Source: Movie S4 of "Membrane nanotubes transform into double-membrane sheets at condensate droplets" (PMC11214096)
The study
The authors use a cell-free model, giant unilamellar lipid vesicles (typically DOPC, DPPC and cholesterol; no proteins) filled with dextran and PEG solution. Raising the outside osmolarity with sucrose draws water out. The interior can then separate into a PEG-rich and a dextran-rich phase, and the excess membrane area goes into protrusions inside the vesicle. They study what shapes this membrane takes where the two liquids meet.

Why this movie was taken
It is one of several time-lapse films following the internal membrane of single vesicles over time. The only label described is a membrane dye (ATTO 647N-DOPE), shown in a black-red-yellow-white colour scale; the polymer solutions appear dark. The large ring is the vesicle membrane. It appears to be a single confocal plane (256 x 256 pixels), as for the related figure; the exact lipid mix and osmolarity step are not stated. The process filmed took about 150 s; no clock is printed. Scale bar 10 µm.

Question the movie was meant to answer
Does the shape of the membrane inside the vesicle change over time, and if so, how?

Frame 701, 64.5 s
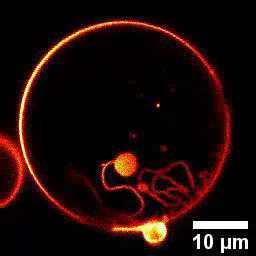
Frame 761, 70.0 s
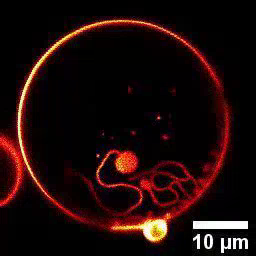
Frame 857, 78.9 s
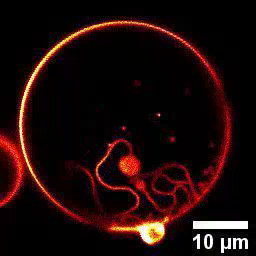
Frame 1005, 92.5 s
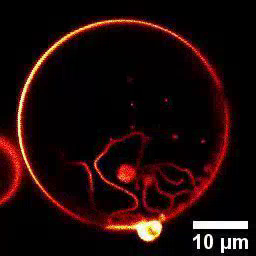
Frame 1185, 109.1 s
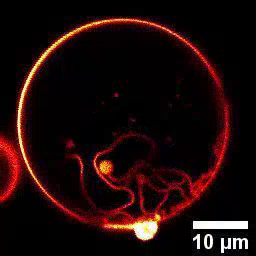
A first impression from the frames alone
The smaller bulb stays near 1.5–2 µm while the initially larger disc shrinks past it and nearly vanishes. At 64.5 s the large disc is about 4.2 µm wide and the small patch about 2 µm. At 150 s the former disc is about 1 µm, but the bulb is still about 1.5–2 µm. If both shared one tension and one size-dependent sheet-tube balance, the smaller should drain first. Its persistence suggests that the two differ locally, for example in wetting, in interface contact, in composition, or because the bulb is a small closed vesicle-like swelling trapping liquid. The notes track the large disc and do not explain this reversal of size order.

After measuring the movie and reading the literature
A small membrane bulb outlasts a shrinking disc
Inside one artificial vesicle, a 1.9-micrometre membrane bulb lost at most a little width over 85 seconds while a larger membrane disc nearby shrank away, and in a second film it stayed put while a disc regrew, before itself starting to shrink.

Spare membrane in a deflated vesicle can lie at the boundary between its two inner liquids as a thin tube or as a flat double sheet, and the source paper shows that each can turn into the other. The reader noticed that in Movie S4 a small bulb outlasts a larger disc. This is confirmed for one bulb and one disc in one vesicle. The disc falls almost linearly from 6.4 to about 2 µm by 125-133 s and then to a tube tip, at about 0.04 µm/s on both sides of a refocus at 64 s. The bulb, followed unbroken from 64.5 s, has a median of 1.89 µm. It is not perfectly constant: cleaned fits give a small loss, 14 to 30 times slower than the disc's.

Movie S3, apparently the same vesicle, tests this in the other direction. A tube end turns back into a sheet while the bulb stays flat to frame 700. But then the evidence turns: the bulb shrinks from about 1.75 to 1.39 µm with its edge still sharp and its brightness undiminished. So it is not permanently frozen, and the late rate is similar to the disc's loss rate in S4. Few frames support the last values, and tilt is possible.

A second case is in Movie S2: a 4.4-5.0 µm rim disc stays put while another disc grows. S2, S3 and S4 may all be one vesicle, so no independent repeat exists. Against a general rule, an early patch in S4 shrank from 3.9 to 2.25 µm in 13.5 s.

What the bulb is remains open. A hollow sphere cut through its middle should show a bright rim; 0 of 141 S3 frames and about 1% of 103 S4 frames do, and its averaged profile is close to a blurred flat disc. A sphere cut at its pole is not excluded. I favour a small sheet or low swelling whose own tube exchanges slowly for a time. That cause is untested: tubes converge on the bulb early, but late in S3 it hangs on a simple stalk with no visible knot. A barrier of the kind in the paper's energy model, or different wetting, would also serve.

The paper shows the bulb unlabelled in Fig. 4A and Fig. S11b, reports sheets that do not change for about ten minutes, shows two steady sheets in Fig. 3D, and explains trapped tubes by knots. What is left is a timed contrast between two neighbours in one vesicle: a modest new case of a known kind.

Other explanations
1. Spherical bulb holding trapped liquid (fixed volume), 12%. For: near-constant width. Against: no bright rim over about 160 s and changing focus, and the late S3 shrinkage. Not excluded: a section grazing the pole mimics a flat disc.
2. Different wetting, position on the interface or composition, 15%. For: nothing direct; the right-hand side is dimmer. Against: equal brightness at one period only. Not testable here.
3. Metastability alone: each swelling sits behind its own barrier, as in the paper's coexistence model, with no blockage needed, 15%. For: S2's 4.4-5.0 µm rim disc is also unresponsive while another grows. Against: a 1.9 µm sheet should be among the least stable.
4. Tube knot or multilamellar blob, 8%. For: tubes converge early. Against: later a smooth tip on one stalk.
5. Measurement floor, blur or another object, 5%. Against: unbroken tracking, two methods. Null test: 51 of 100 plain tube maxima also return a size, but spread over 0.7-3.2 µm, so single readings mean little and the series does.
Counter-case to 'small ones are inert': an early S4 patch fell from 3.9 to 2.25 µm in 13.5 s (f130-277), while also dimming.

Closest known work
PMC11214096 (source, opened) is the nearest: reversible tube-sheet change, sheets static for about 10 min, trapped knotted tubes, several sheets per vesicle. Left as new: a timed side-by-side of one changing and one nearly static swelling, in one vesicle.
PMC6465328 (opened, passages): same system; tubes at the liquid interface, necklace-like when short and cylindrical above a critical length. No micrometre sheet or static bulb in the passages read.
PMC9965763 (opened, passages): review; says tubes become double-membrane sheets starting at their interior ends, citing the source work. Nothing in the passages read on swellings behaving differently.
PMC7018976 (search entry only): beads on tubes from local heterogeneity; relevant to rival 2.
PMC3299685 (search entry only): size and rim effects on double-membrane sheets; about closure.

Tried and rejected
Tracing the bulb before the f697/700 refocus: a stalked bulb of 2.5 to 2.15 µm (f4-109) and the shrinking patch are both candidates. Patch readings before f130 are contaminated by the rim. A third small bulb at the left of S4 mostly reads 1.43-1.58 µm, with failed readings of 1.85, 2.40 and 2.88; attachment unclear, not used. Object-to-stalk ratios often picked a neighbouring tube. First disc fit was off-centre and redone. Aligning S4 with S3 by the bright ball failed because the threshold caught the scale bar; the same-vesicle claim rests on diameter and layout. The order S4 then S3 and the gap are inferred. My first statement that the bulb is unresponsive throughout S3 was too strong: it falls from about f700 on, at -1.46±0.31 µm per 1000 frames (f700-850, n=25), and f400-700 alone also slopes -0.45±0.15 (n=50). Bulb size and brightness correlate weakly and negatively (rho -0.31), so dimming does not explain the shrinkage. After the f861 black frame the bulb is not seen again.

